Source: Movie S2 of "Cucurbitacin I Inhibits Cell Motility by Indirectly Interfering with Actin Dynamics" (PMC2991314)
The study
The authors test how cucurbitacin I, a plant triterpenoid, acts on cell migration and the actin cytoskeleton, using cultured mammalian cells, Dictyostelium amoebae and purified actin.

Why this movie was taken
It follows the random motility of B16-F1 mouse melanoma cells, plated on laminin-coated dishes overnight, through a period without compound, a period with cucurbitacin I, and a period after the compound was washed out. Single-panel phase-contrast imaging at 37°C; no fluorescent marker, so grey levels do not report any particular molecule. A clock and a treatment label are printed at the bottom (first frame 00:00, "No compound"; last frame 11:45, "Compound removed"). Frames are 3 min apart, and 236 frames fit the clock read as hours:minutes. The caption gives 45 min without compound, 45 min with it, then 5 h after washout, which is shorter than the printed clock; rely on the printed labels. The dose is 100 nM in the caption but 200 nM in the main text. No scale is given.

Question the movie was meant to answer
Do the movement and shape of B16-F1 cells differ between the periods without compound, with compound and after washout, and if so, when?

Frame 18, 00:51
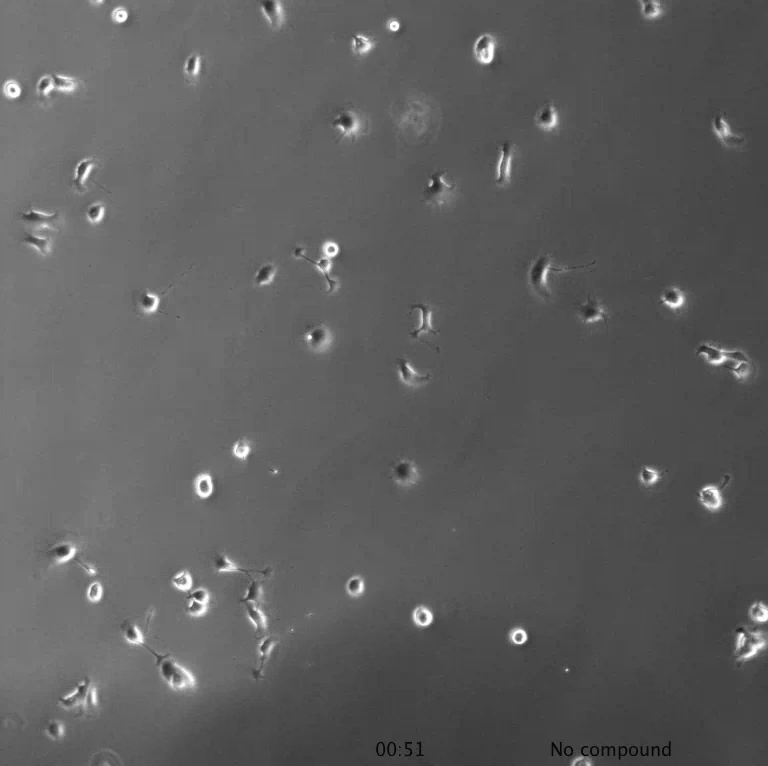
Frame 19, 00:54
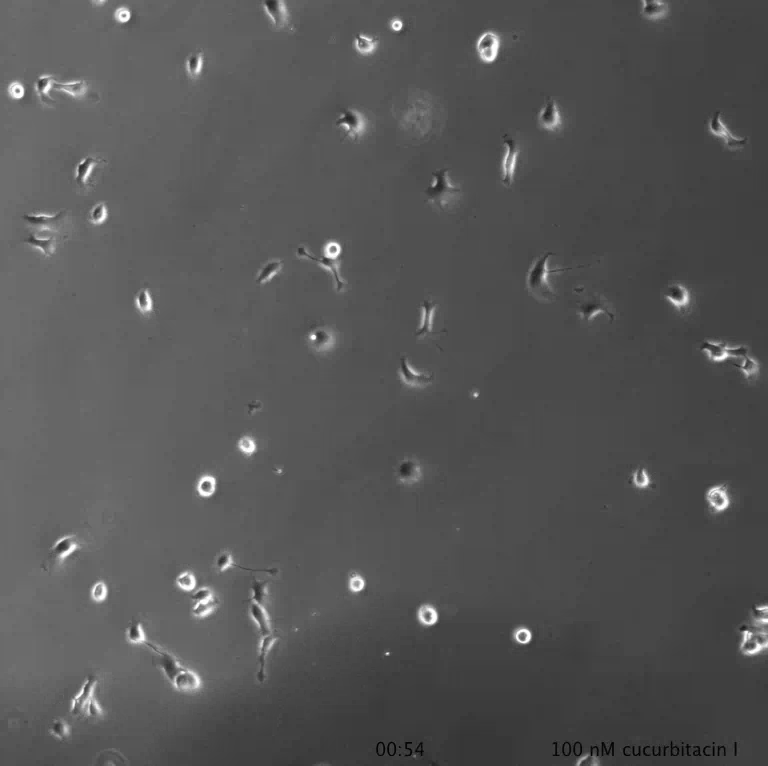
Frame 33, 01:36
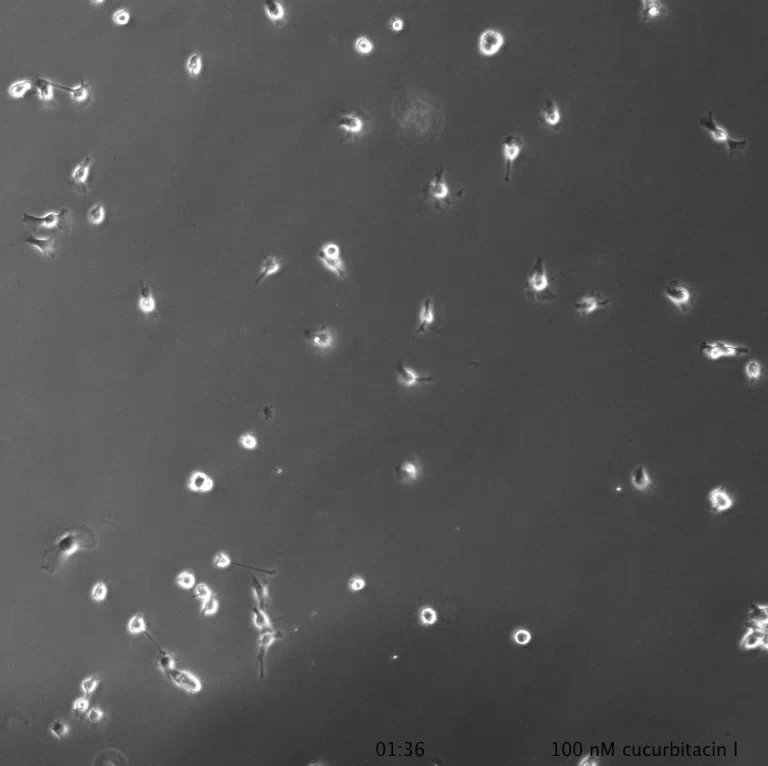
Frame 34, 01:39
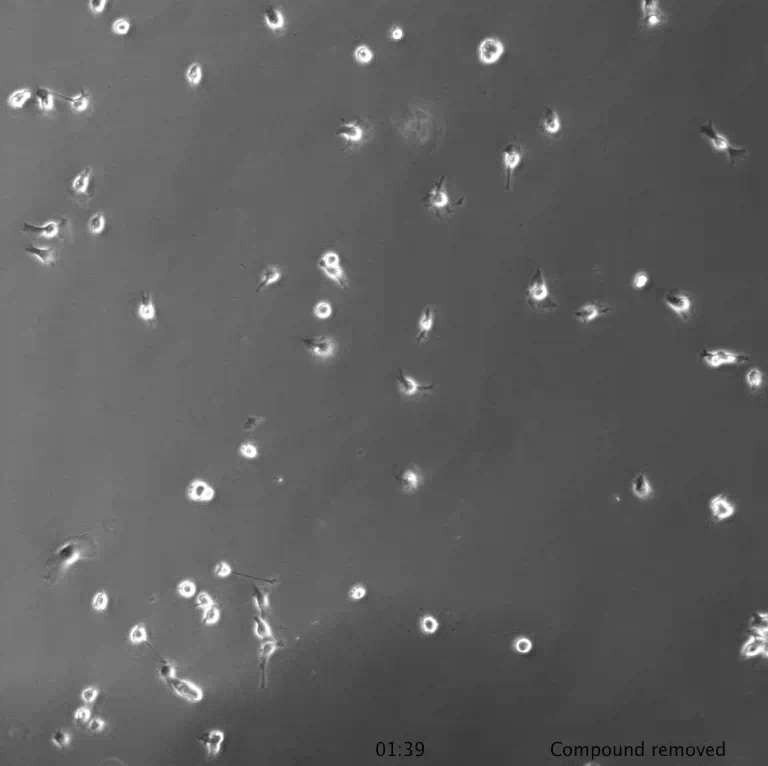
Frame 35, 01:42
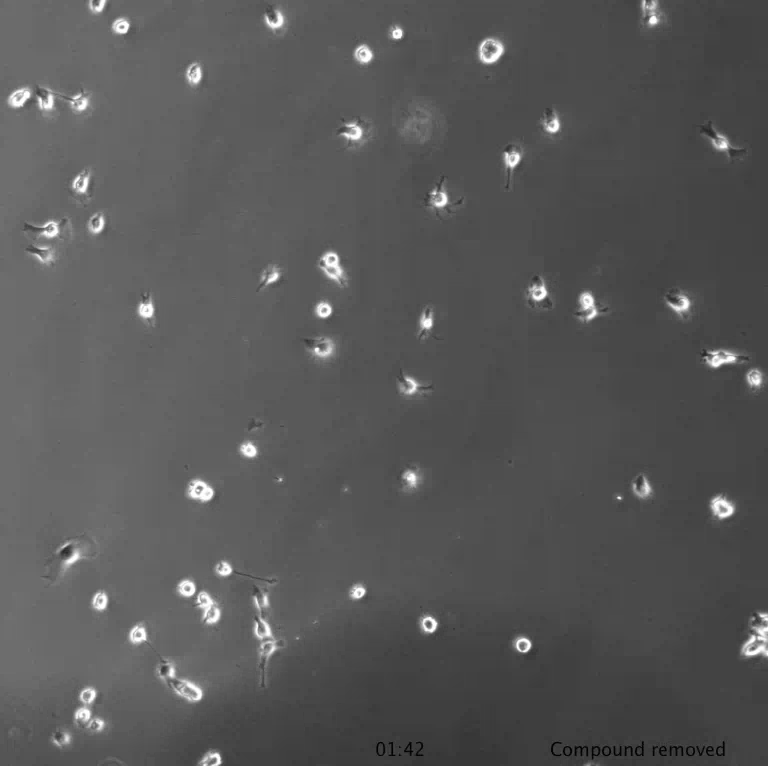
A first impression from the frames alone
Travel stops within minutes of cucurbitacin I, but body contraction takes tens of minutes. Seen: the share of cells shifting noticeably drops almost from the first treated frames, while spread bodies thicken and arms shorten gradually up to 01:36. A compound that acted mainly by raising contractility might be expected to change shape as early as speed. Inference: front protrusion or actin turnover fails first, and existing contractile force then slowly wins. Faster entry of the drug than its structural effect, or an effect of the medium exchange itself, remain possible.

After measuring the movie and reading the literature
Cells stop crawling before their bodies contract
Melanoma cells slow sharply within a few minutes of adding cucurbitacin I and round up over roughly half an hour, an order that the source paper already describes.

The tests that would show cause are missing: no vehicle addition for these cells, no actin or myosin reporter, no blebbistatin or ROCK inhibitor. What follows is about timing.

Spread melanoma cells slow before they round up. All 18 of 18 spread cells tracked in Movie S2 had smaller median steps in the first three treated intervals than before; 10 of 18 had fallen below half by then and 15 of 18 by frames 24-33. The median step fell from 1.6-1.9 px to 0.8 px in one clean interval and 0.3-0.6 px afterwards. The 14 rounder cells slowed only later.

Rounding, measured by halo brightness, had occurred in 17 of 18 spread cells by frame 33, but in only 4 of 18 clearly by frames 23-25. Its half-time is 33 min counted to the later plateau and 27 min (12-33) counted only in drug; 15 of 16 scorable cells took at least 12 min.

Some measurements weaken the numbers. Halo brightness was already rising before drug (77 to 105), and mask area hardly changed. In Movie S3 pixel activity did not fall at once, although edges visibly stop and retract. The last frame of S2, labelled 11:45, actually belongs between frames 18 and 19, so the printed 3 min step at drug addition is probably longer. I claim the order and rough scale, not a precise lag.

The order also appears at field level with jasplakinolide. Dictyostelium, where the drug should do nothing, show no fall in activity, in line with Figure 5.

The source paper already states the finding: protrusion freezes within a minute 'while retraction took place over a longer time scale', with stills in Figure 4. Only counts and half-times at 100 nM are added.

The proposed mechanism is plausible but untested here. The nearest tested precedent is jasplakinolide in growth cones, where edge assembly stops, myosin II pulls the edge back and blebbistatin prevents it (PMC3281045). But cucurbitacin I is also reported to stimulate RhoA/ROCK and phospho-myosin II (cited), so the contractile force may be raised rather than merely existing, and slow rounding cannot tell these apart. A myosin or ROCK inhibitor before the drug, with a vehicle control, would. The observation is sound, ordinary and already published.

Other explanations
1. Raised contractility (RhoA/ROCK), as driver or addition, about 27%. For: Sari-Hassoun 2016, known only by citation and title in PMC5452965; RhoA dependence of cucurbitacin B actin aggregation in melanoma cells (PMC3972149); early blebs and retraction in S3. Against: travel falls first; jasplakinolide gives a similar order. Untested.
2. One trigger, two readouts: speed is lost at once while mechanical rounding is slow. About 12%; not separable from the best account here.
3. Medium addition alone, about 4%. For: no B16-F1 vehicle movie; jump and hidden gap at addition. Against: arrest persists for more than an hour after washout, and Dictyostelium show no fall after an addition, though that is another organism and protocol.
4. Artefact, about 2%. For: misplaced frame 236, uncertain step 18->19, pre-drug halo rise. Against: the speed change holds across frames 20-33 in single cells.
Slow drug entry does not explain the quick slowing, but the lower dose could slow rounding in S2 relative to S3.

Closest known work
Nearest: PMC2991314 (source, opened): same order in words, movies and stills. Left as new: only per-cell counts and half-times at 100 nM.
PMC3281045 (opened, passages): jasplakinolide in Aplysia growth cones; assembly stops, persistent myosin II retracts the edge, blebbistatin prevents it. Same logic; different drug and cell.
PMC3972149 (opened, passages): cucurbitacin B, A375/B16F10 melanoma, aggregation through Galpha13/RhoA/PKA/VASP; no stop-versus-rounding timing in passages read.
PMC5452965 (opened, passages): cucurbitacins B, E, I in HeLa/U2OS; slight shape change at 1 h; cites Sari-Hassoun 2016, which I did not find or open.
PMC3751690 (opened, passages): cucurbitacin binds cofilin1 and inhibits severing, in conflict with the source; no motility kinetics in passages read.
PMC10867458 and PMC3048206: search results only, not opened.

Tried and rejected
A check segmentation merged clusters and halos; not used for half-times. Mask area as contraction readout: nearly flat. A check failed on the black frame in S3; redone in a check. S3 pixel activity as a measure of protrusion: went against an instant stop; blebs and retraction may keep it high, but that was not separated, so it is reported as contrary. S3 kymographs: few hand-placed lines, illustration only. Washout exchange as a vehicle control: cells were already stopped. My first count of 16 of 16 slowed cells used only cells scorable for halo; replaced by 18 of 18 lower, 10 of 18 below half.

